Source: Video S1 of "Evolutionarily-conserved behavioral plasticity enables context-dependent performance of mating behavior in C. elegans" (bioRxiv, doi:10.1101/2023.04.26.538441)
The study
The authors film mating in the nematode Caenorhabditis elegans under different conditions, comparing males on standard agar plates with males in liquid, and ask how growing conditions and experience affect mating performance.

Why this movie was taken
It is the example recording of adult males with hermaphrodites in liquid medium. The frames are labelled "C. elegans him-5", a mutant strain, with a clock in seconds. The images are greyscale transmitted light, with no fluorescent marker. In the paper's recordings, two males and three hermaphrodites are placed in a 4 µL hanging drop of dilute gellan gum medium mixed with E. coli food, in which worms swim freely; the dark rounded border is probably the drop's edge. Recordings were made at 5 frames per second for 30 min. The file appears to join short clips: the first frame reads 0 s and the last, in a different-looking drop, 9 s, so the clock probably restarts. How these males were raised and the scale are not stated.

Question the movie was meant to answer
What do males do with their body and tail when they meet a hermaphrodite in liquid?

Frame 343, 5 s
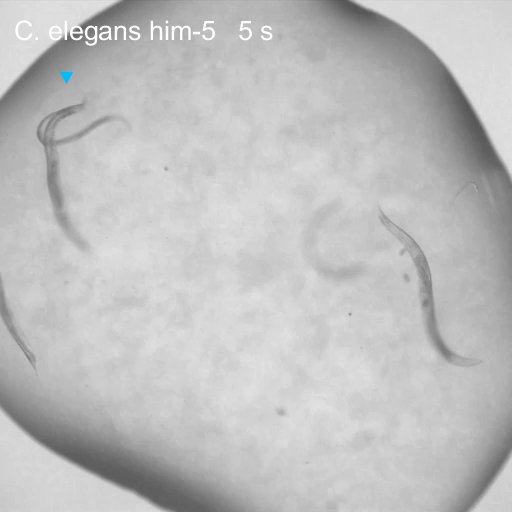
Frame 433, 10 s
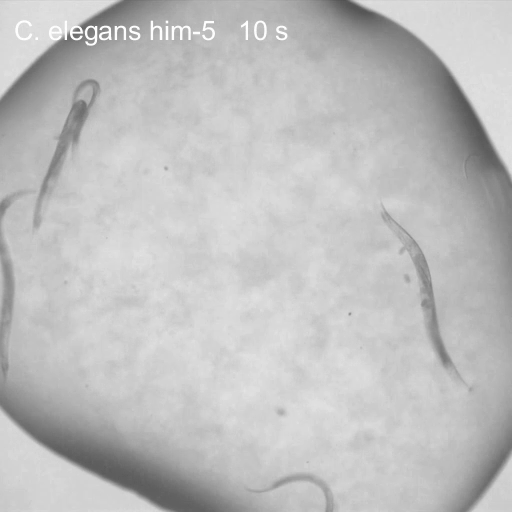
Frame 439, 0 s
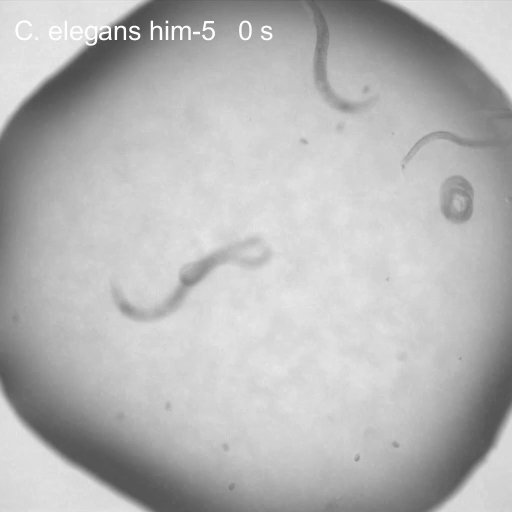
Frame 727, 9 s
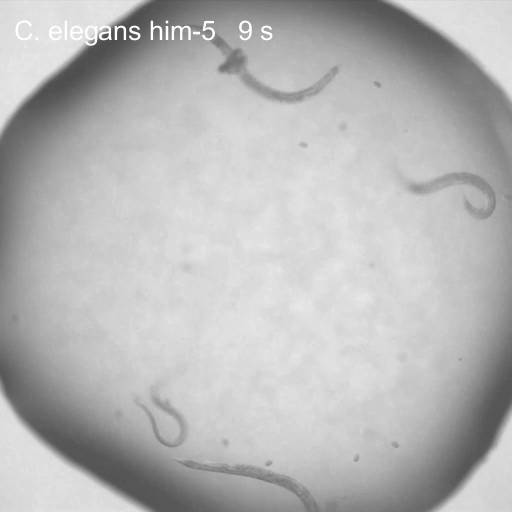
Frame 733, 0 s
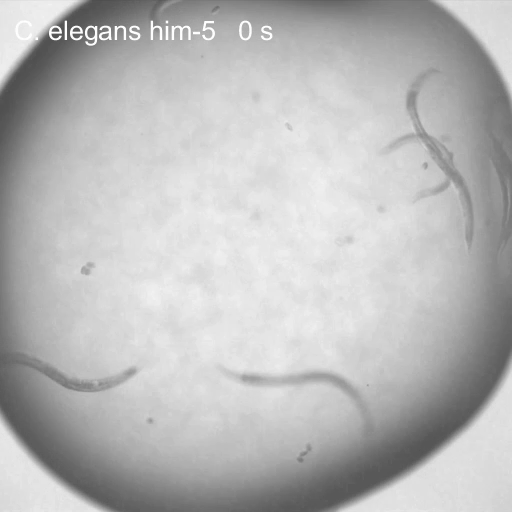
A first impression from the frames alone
Males in liquid grip a swimming partner with a tight coil around her body, in place of flat tail-to-body scanning. Seen: compact rings or knots around a hermaphrodite recur in most clips and in every drop, form within about 1-3 s of contact and shift along her. Known from other work: on agar, the male backs with his tail pressed flat to one side of her and turns only at her ends. Inference: without a surface to hold both animals in one plane, the male switches to an encircling grip that keeps his tail on her as she moves in three dimensions. The recurrence suggests a context-dependent motor programme, not an accidental tangle. Turn number and handedness cannot be resolved.

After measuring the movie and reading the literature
Swimming male worms coil around their mates
In liquid, male C. elegans wrap their bodies like a ring around a swimming hermaphrodite, seen clearly in 14 of the movie's 15 clips, and this is exactly the "spiral mating" that the authors discovered and named.

The movie has no agar, inert-object or mutant comparison, so it can show that males coil in liquid but not why or only there. With that limit, the reader's observation is right, and it is the headline result of the source paper.

On agar a male backs along the hermaphrodite with his tail pressed to her. In these drops he forms a ring around her. The file joins 15 short clips from six drop settings, judged from clock resets and five image jumps. Going through every clip at five-frame steps, I found a clear ring or knot around a hermaphrodite in 14 of 15, and a brief doubtful one in the remaining clip. The clips were chosen and marked by the authors and I did not score blind, so this is recurrence, not frequency.

The cleanest case is 1696-1821. Held to her by his tail, the male bends, closes a ring by frame 1731, keeps it for about 45 frames, moves his tail to the end of her body and unwinds. The same order is seen at 571-661 and 1326-1406. In these three cases the ring closed about 1-1.5 clock seconds after contact.

Several things went against the reader's wording or my own tests. Frame 155 is mainly a bend and grip. Coiling does not replace tail scanning: males also lie lengthwise along her and can hang on by the tail alone, once for at least 95 frames. A body-thickness measure failed to separate rings from other crossings. Rings with no partner inside occur at 111-131 and 236-256, so a general coiling tendency may contribute.

Accidental tangling is still unlikely given the recurrence and the ordered release. The paper names the behaviour spiral mating and describes grip, winding, sliding, cupping and an occasional dorsal coil. Figure 1 draws these steps and contrasts agar, Figure 2B plots winding by rearing condition, Figure 3 extends it to isolates and species, and the video legend states it. Figure 4 concerns tail rays. Earlier work describes spiral mating as a trait of other Caenorhabditis species.

Verdict: observation confirmed; interpretation supported, with the liquid dependence taken from the paper and the benefit for holding on still inferred. Nothing new is established. Turn number and handedness, absent from the text I read, cannot be settled from one view, and the free rings are a weak lead.

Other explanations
1. Accidental tangling: about 3%. Against: 14 of 15 clips, and orderly unwinding with tail displacement in the three followed cases. For: bodies cross often, and three worms overlap near 2466-2481; clips were chosen by the authors.
2. A general male coiling tendency not aimed at a partner, as a contributing part: about 20%. For: a thin worm coils into a tight ring as it leaves her tail (111-131) and a ring with no partner inside is seen at 236-256. Against: other rings enclose her and precede tail displacement. The tail-attached coil at 1016-1031 matches the paper's dorsal coil step, so the free rings may simply be that step outlasting the grip.
3. Flat overlap that looks like a ring: under 3% for the clear cases. Against: the side-on ring closed for about 45 frames (1731-1776). It remains possible for the doubtful clip at 136-231.
4. Hermaphrodite coiling: explains only the thick-bodied spiral at about 2406-2480.

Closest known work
Nearest: source preprint 10.1101/2023.04.26.538441 (opened): same animals, movie and claim. Left as new: nothing established; turn number, handedness and free rings are only open questions.
PMC3277298, Kiontke 2011 (opened at passages): male coiled around the female, found there only in the Angaria group; a species trait, not a liquid response of C. elegans.
PMC6457397, Stevens 2019 (opened at passages): C. parvicauda mates spirally on agar and C. quiockensis shows spiral mating; again a species trait.
PMC11148144 (opened at passages): viscous medium supports efficient C. elegans mating, unlike liquid S medium; no coiling in the passages returned.
PMC7255866 (not opened, abstract only): the backing, turning and vulva-location steps of ordinary mating.

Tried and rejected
Body-thickness measure near the arrow: failed to discriminate, dropped. Turn number: two dark bands at 1751-1756 suggest about two turns in one case; handedness cannot be read from one view. Coil rate: rejected, clips are author-selected. Seven literature searches returned no other paper, by title and opening, on liquid-induced coiling of C. elegans males.

